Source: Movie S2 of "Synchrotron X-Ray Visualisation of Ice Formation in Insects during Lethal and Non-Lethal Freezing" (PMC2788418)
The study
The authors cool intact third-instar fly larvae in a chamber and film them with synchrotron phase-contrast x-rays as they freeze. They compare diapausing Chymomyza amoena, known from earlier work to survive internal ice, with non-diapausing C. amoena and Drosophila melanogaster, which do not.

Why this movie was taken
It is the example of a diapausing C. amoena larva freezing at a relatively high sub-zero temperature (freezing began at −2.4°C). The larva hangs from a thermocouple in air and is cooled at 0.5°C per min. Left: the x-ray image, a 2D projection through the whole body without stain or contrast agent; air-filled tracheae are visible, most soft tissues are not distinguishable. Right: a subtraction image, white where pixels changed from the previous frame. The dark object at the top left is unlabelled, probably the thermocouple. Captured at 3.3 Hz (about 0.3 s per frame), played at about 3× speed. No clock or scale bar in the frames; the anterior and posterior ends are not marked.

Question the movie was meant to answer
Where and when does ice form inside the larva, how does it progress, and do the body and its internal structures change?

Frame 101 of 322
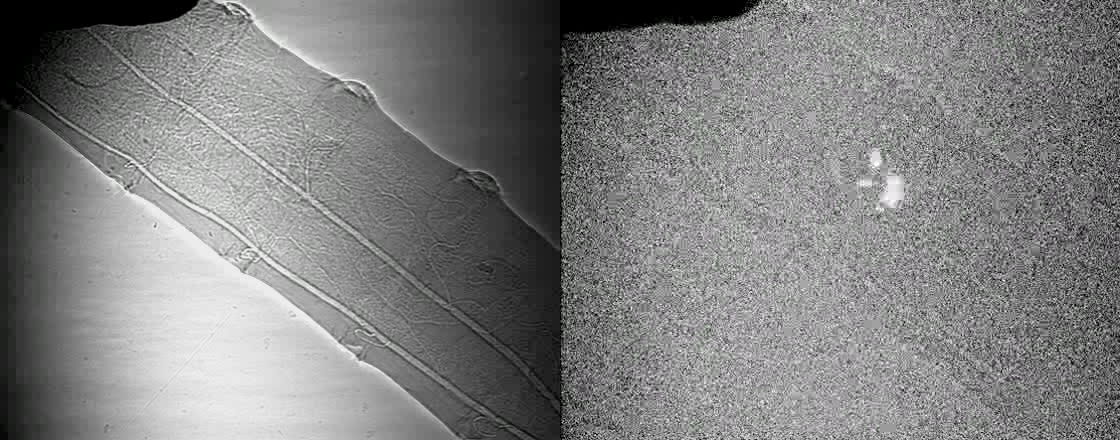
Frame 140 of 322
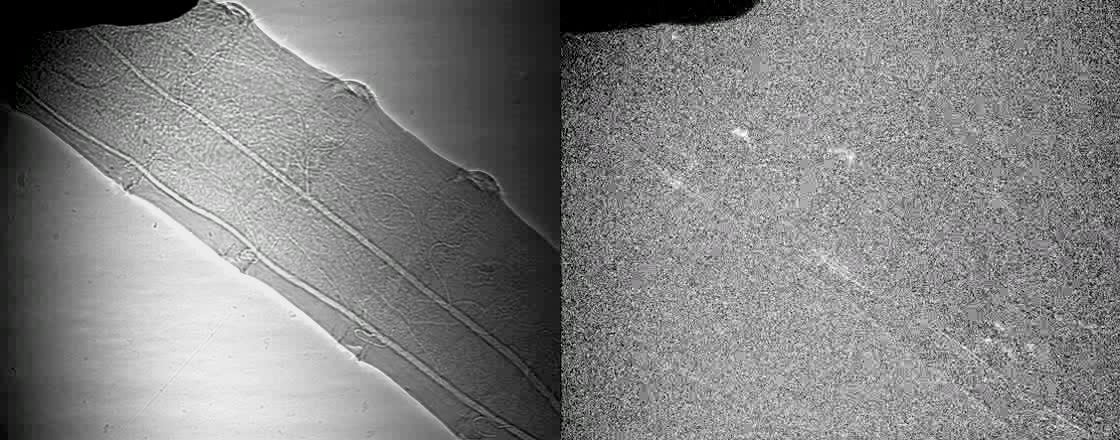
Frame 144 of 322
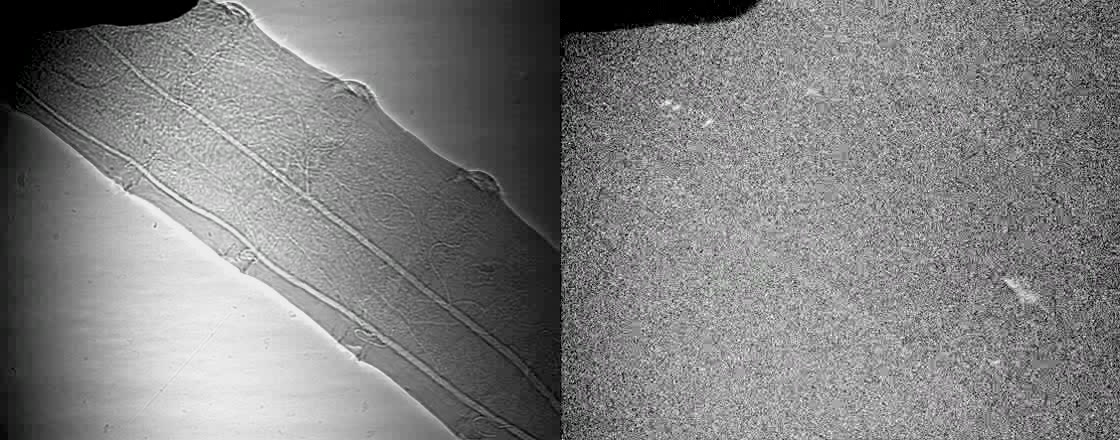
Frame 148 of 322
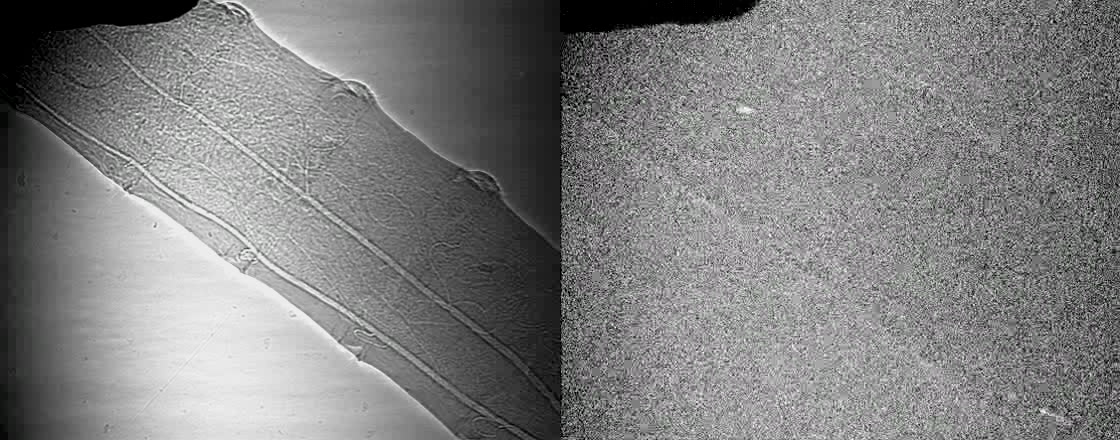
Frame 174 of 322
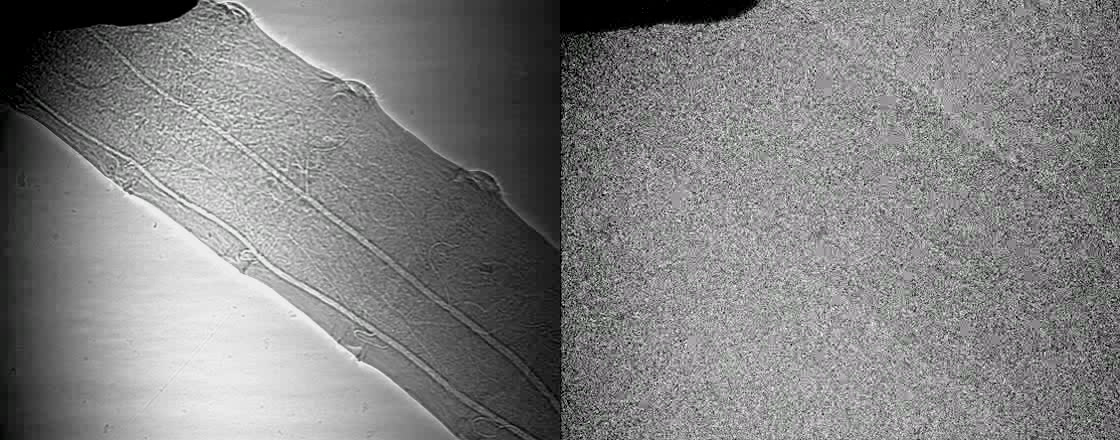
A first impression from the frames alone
Flashes dim the x-ray image for about one frame and then clear. Compact patches switch on and off within about 0.3-0.6 s and, where the x-ray view was refreshed in time, the image under them dims and then recovers (about 2% in one burst, about 5% for the crescent). Pockets freezing once should leave a lasting step. Best inference: ice crystals already present briefly rotate or strain into a diffracting angle and remove intensity from the direct beam. If so, the subtraction video records crystal motion more than new ice, and counting its bright events would misestimate freezing progress. Similar flashes in the companion movies argue that they are not specific to survivors.

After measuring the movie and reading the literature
Freezing-larva x-ray flashes are mostly one-frame blinks
In an x-ray film of a freezing fly larva, 87 of 102 isolated bright patches, a kind the authors read as small pockets of fluid freezing, undo themselves one frame (about 0.3 s) later, and where the x-ray image can be checked it dims and returns, which fits existing ice crystals briefly passing through a diffracting angle better than new ice.

Not tested, and decisive: no raw frames or diffracted beams are available, so the cause is inferred; flashes that do not pair were not tested for a lasting mark.

As this larva freezes, compact patches flash in the subtraction panel for over a minute. The authors read such patches as small compartments of fluid freezing (Fig. 5). Freezing is lasting, so the question is whether a patch stays changed.

Mostly it does not. The panel compares successive frames (noise correlates at lag one, not two), so a lasting change lights once and a one-frame change twice in the same outline. In Movie S2, 87 of 102 isolated flashes lit again exactly one frame later; 7 never did. The x-ray panel agrees where it was refreshed. The crescent went 89.9, 83.2, 90.05 grey levels over frames 268-270. At keyframes, 7 of 7 patches switching on were darker than both before and after, and 3 of 3 caught at their second flash had recovered. Between keyframes the panel is less helpful: of 22 clear dimmings only 5 showed recovery in the next frame, most being stale or undecidable. Across 83 paired flashes the lasting change was -0.015 +- 0.093 grey levels, and texture was as well preserved under flashes as beside them, though the same measure registers whole-body freezing.

The best explanation, about 75%, is Bragg extinction by existing ice. At 15 keV and 1 m the diffracted beam would miss the camera by over 20 cm, leaving only a dark patch; an angular change of order ten microradians switches a grain on or off (structure factors assumed). Loaded laboratory ice shows arcminute misorientations, and rotating protein crystals blink in living worms. Rotation, bending, strain and slight beam or sample drift cannot be told apart, and brief fluid movement is not fully excluded.

Other movies support this less strongly. In D. melanogaster (S4) 21 of 37 isolated flashes paired and 14 did not recur; keyframe dips occur in 10 of 15 patches in each of S1 and S3. S5 and S6 are not testable. Early patches in S2 (frames 31-48) did not pair, 0 of 9. Some unpaired flashes may be true freezing, as the authors say. The blink is not confined to larvae of the surviving kind.

The consequence is for measurement. The end of freezing was set by the last isolated event. If such events are mostly blinks, durations at high sub-zero temperatures and the 27 um 'compartment' size may partly describe crystals under strain. Integrating intensity under each patch in the original TIFFs would settle reversibility; an off-axis detector would settle diffraction.

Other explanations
(a) Small compartments freezing (the authors). For: compact patches during freezing; unpaired flashes (7/102 in S2, 14/37 in S4) are what it predicts and were not tested further. Against: 87/102 S2 starts undo in one frame, and grey and texture return under paired ones. About 5% for paired S2 flashes; open for unpaired ones. 
(b) Brief freeze-melt, fluid or gas movement. Reversible, so pairing alone does not exclude it; should give bright/dark edges and displaced texture, whereas darkening dominates and texture is unchanged, but block refresh limits edge detail. About 15%. 
(c) Codec artefact or lag-2 subtraction. Noise shows lag 1; the hook beside the crescent switches off at frame 270 while the crescent stays; dips occur in keyframes. About 3%. 
(d) Detector hits or beam flicker. Would appear in air; rate there about 180 times lower. About 2%. 
(e) Slight drift of beam energy, direction or larva bringing stationary grains through Bragg: same optics, different cause; not tested, included in the 75%.

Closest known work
Nearest for the phenomenon: PMC2788418 (opened), same patches, read as freezing. Nearest for the mechanism: PMC10706802 (opened), diffracted spots from protein crystals inside living C. elegans blink as crystals rotate through the Bragg condition; same optics, but protein, and diffracted spots rather than loss from the direct beam. 
PMC8819013 (opened): blinking from gold nanocrystals on an ice-binding protein in worms to -10 C; the gold diffracts, not ice. 
PMC4453972 (opened): Bragg imaging of a loaded ice crystal, about 5 arcmin misorientation, well above the acceptance computed here; hours, no animal. 
PMC7935957, PMC7598096 (abstracts only): blinking silver halide grains; diffraction contrast tomography. That a diffracting grain dims the direct beam is established knowledge. 
Left as new: that most isolated flashes in S2 are reversible dimming, and the proposal that they are ice blinks. Ten searches of open papers found no such re-reading.

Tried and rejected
Lag-2 subtraction or duplicated frames: rejected by noise autocorrelation. Lasting grey or texture change under paired flashes: none, with whole-body freezing as the texture control. Non-keyframe left-panel values after a flash are weak evidence: only 5 of 22 clear dimmings show recovery one frame later, the rest being stale, partial or darker. Only 61% of refreshed crescent pixels are individually darker; the codec probably flattened texture there, so the mean is used. Pair test in S1/S3 not valid with alternate frames. S5/S6 too few patches.

